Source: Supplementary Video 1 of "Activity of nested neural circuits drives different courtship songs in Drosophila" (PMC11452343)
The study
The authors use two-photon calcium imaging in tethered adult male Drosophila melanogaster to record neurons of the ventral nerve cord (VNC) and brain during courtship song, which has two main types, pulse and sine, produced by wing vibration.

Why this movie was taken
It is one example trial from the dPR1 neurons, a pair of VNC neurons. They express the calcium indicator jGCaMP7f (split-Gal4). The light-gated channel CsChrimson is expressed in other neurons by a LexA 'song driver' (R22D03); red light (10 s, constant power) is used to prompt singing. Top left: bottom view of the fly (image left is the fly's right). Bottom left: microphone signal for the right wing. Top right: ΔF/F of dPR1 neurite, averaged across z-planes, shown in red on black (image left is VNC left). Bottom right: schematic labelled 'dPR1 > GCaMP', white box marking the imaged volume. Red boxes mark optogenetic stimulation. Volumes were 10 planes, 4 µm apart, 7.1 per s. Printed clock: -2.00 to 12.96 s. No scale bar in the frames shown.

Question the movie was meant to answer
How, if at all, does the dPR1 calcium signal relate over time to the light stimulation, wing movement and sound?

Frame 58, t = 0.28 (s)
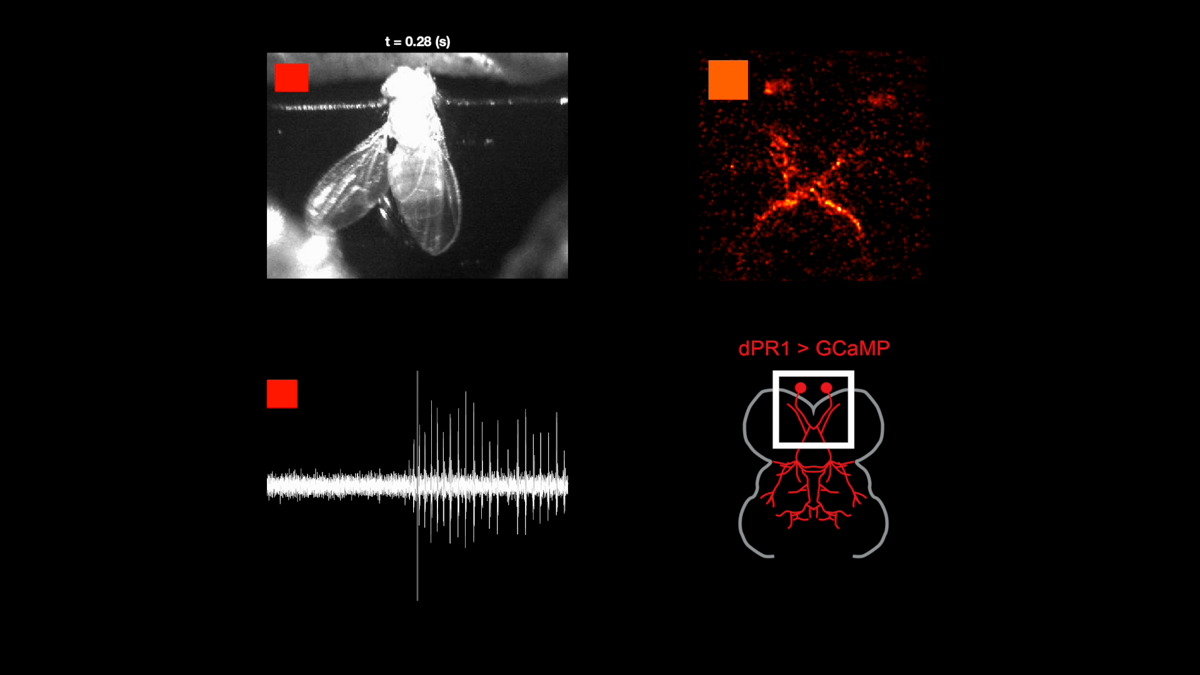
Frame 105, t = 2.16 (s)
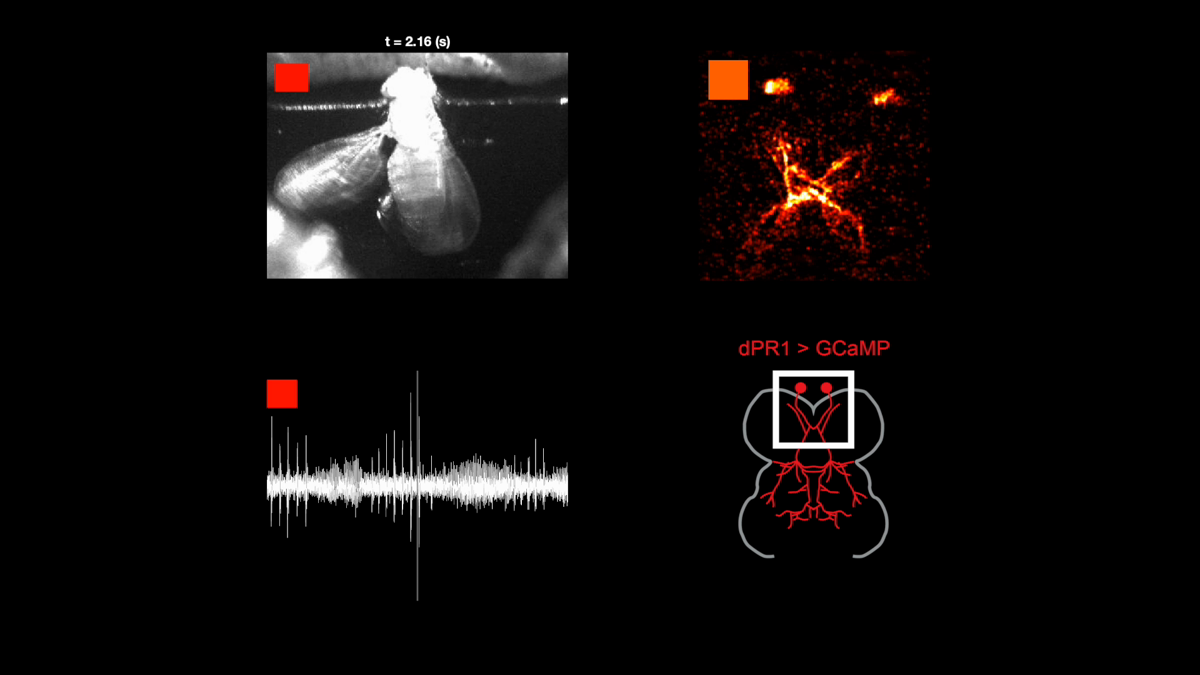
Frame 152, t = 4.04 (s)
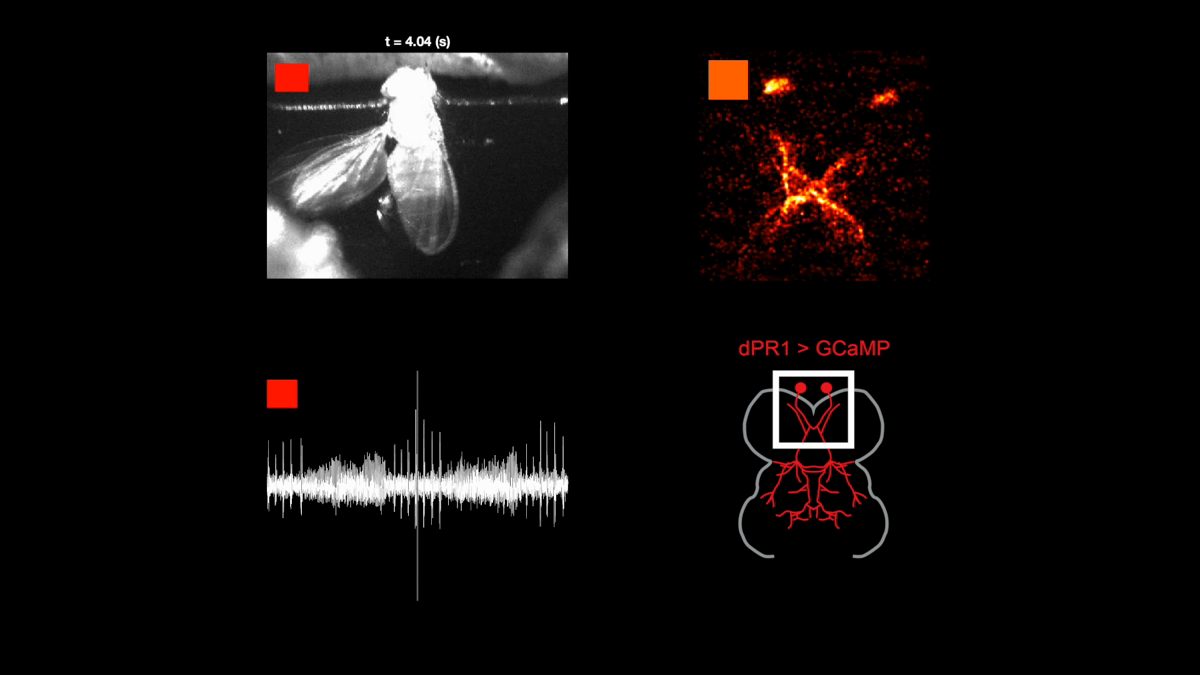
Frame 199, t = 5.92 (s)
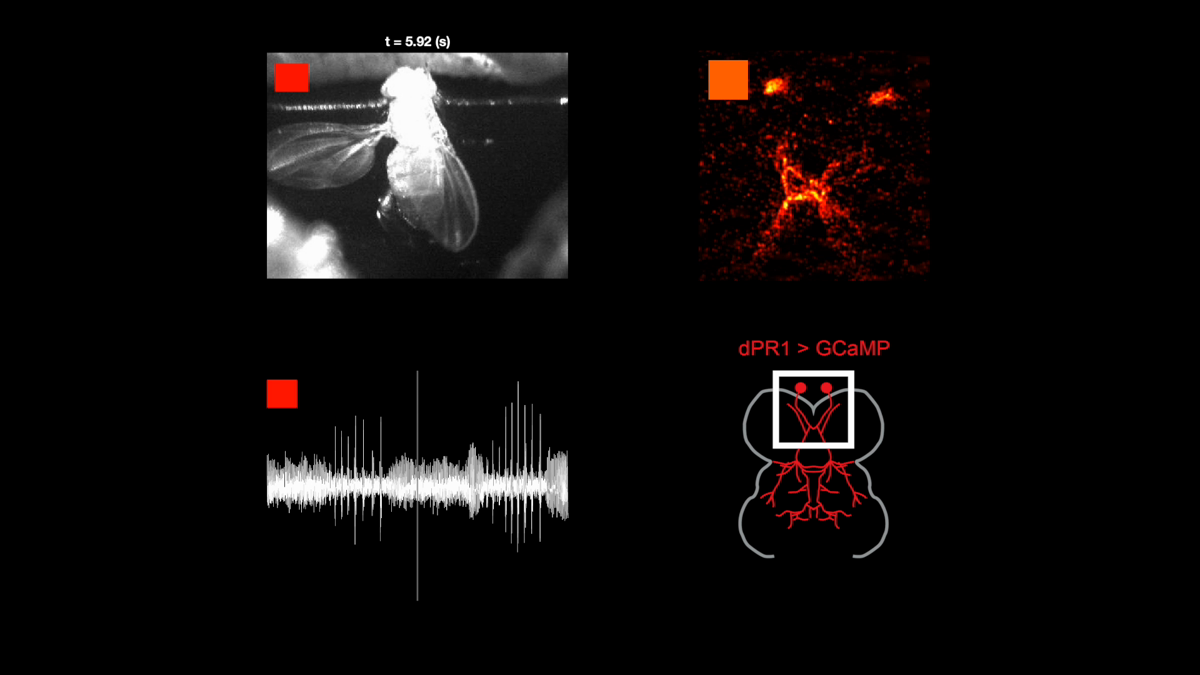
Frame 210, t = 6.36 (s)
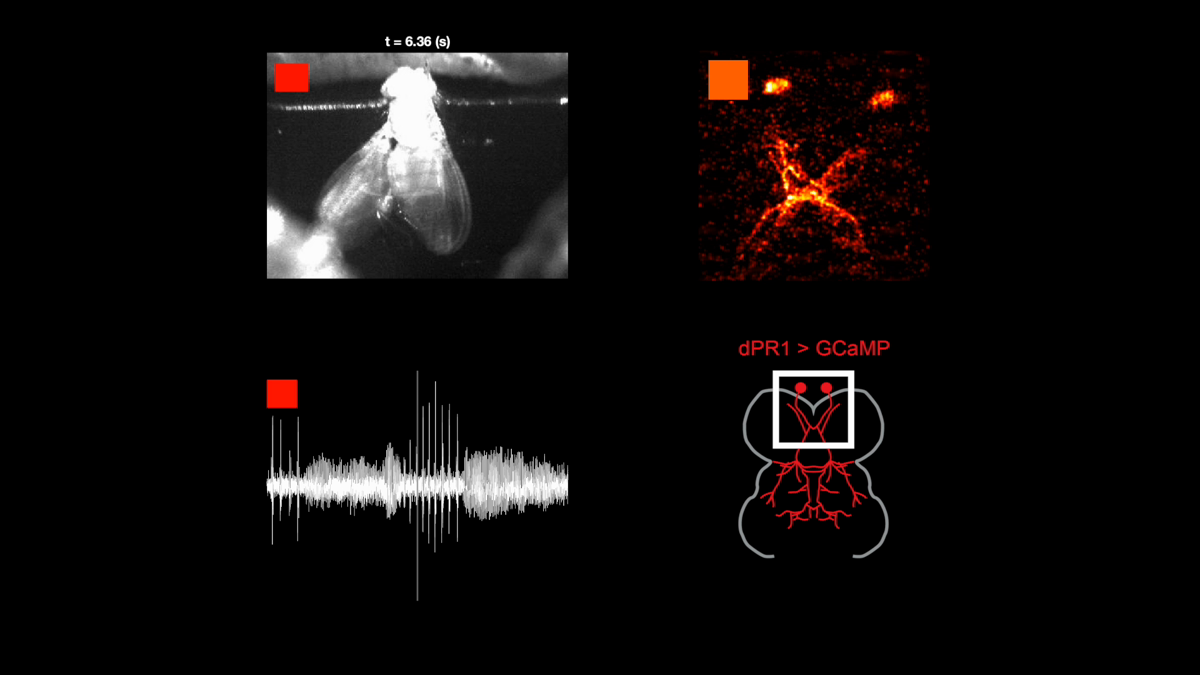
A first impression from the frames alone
DPR1 calcium cycles with song mode under constant light: high around pulse, sagging in every sine bout. Seen: with the stimulation box on throughout, the neurites are bright in and around pulse trains (4.04, 5.60, 9.04-9.12 s) and dimmer in hums (3.72, 5.92, 8.32-8.60 s), over about nine alternations. Troughs deepen as sine bouts lengthen, while peaks stay similar. Loud sine with the right wing extended accompanies falling calcium, so light, extension and sound amplitude each fail as a sole explanation. Inference: dPR1 gets pulse-preferring excitation, inhibition in sine, or both. It would then be a mode-selective song neuron rather than a general song-on neuron.

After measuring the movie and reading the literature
DPR1 neurons prefer pulse song over sine song
In one trial of a male fly singing under constant red light, calcium in the dPR1 nerve-cord neurons is higher around pulse song than in sine song, which the source paper already reports in ten flies.

The finding is real in outline, and it is already the source paper's result. Two of the first reader's details do not stand: peaks are not constant, and the link between longer hums and deeper troughs is not separable from time in this trial.

The movie is one trial from one male that alternates pulse trains and hums under steady red light. I rebuilt the sound from the scrolling trace and read the neurite signal from the heat map. The signal is 0.407 in pulse and 0.307 in sine (colormap units) and tracks song type (r = +0.73 and -0.71 after detrending, beyond every circular shift). Pulse fraction raises explained variance to 0.756, against 0.487 for wing brightness and loudness together.

Event by event, it rises around 9 of 9 later pulse trains, already starting in the volume shown before the first pulse in 9 of 9. It falls across 9 of 9 hums of at least 0.15 s when aligned 70 ms early, which no shifted control matched. At zero lag the fall is only 6 of 9, and at +70 ms 3 of 9, because the signal turns up before the hum ends. So 'sags in every sine bout' needs that alignment, and volume timing is not printed in the movie. Trough depth follows bout length (rho -0.88), but not once time is controlled (partial -0.28, p=0.47), and peaks fall through the trial (rho -0.77).

No second dPR1 movie exists. One TN1A-2 movie shows the opposite sign, and the pan-neuronal movie has pulse-preferring patches, as in Fig. 4 and ED Fig. 6.

The best account is a pulse-selective neuron whose calcium decays in sine. The cause is untested here. Decay in hums is no faster than after the stimulus, so inhibition is not required, but a non-zero floor leaves weak residual firing possible.

The paper states and plots the cycling, gives the preference for 20 neurons, splits by bout length, and matches decays at 1.01 and 0.99 s. It also shows pulse on dPR1 activation and little effect of wing removal on pIP10-evoked signals. It proposes pMP2, which cycles likewise, as the deciding input, and disputes the mutual-inhibition model of PMC10600009.

What remains is a single bilateral rise after light-off as the wing folds, not found in the text or figures read. One event cannot carry a claim.

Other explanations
1. Light alone: constant while the signal cycles; dPR1 calcium also rises in pulse song outside stimulation, and decapitation abolishes driver-induced song. About 2%.
2. Wing extension, feedback or loudness: add nothing beyond pulse here, but wing angle itself was not measured. Wing removal had little impact on pIP10-evoked dPR1 signals. About 3%.
3. Motion, bleed-through or display scaling: background nearly flat although r=0.49 with the signal (probably blur or noise, not shown); opposite sign in TN1A-2. About 1%.
4. A switch signal, not song type: this movie cannot decide it, since its bout-length effect vanishes when time is controlled. The paper's bout-length split argues against it. About 4%.
5. Active inhibition in sine, as in the mutual-inhibition and rebound model (PMC10600009): decay is no faster in sine than after offset, so not required, but not excluded. About 20%; compatible with pulse selectivity.
6. Indicator slowness plus slow drift: probably explains the late deep troughs and falling peaks, not the alternation itself.

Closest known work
PMC11452343 (opened, source): same neurons, driver, indicator and result in 10 flies; nothing in the candidate is left as new. PMC10600009 (opened, passages): song modes from mutual inhibition and rebound; dPR1 imaging 'tightly correlated' with the pIP10 stimulus, data not shown; differs in having no dPR1 comparison by song type in the passages read. PMC10312520 (opened for 'dPR1', no match). Other hits in checks not opened.

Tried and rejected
First drop count in sine rejected as biased and replaced by start-to-end change with shift controls, which depends on alignment. Bout-length effect not retained after controlling for time. In TN1A-2, the peak-minus-trough count gave 2 of 4 and was not informative. First scroll estimate failed, redone. Two scripts failed on syntax, rerun. The exponential floor fit for 6.5-7.15 s was degenerate and is unused. At about 7.4-7.7 s dPR1 stays high with the right wing folded and faint right-microphone pulses; other-wing singing is likely but untested.

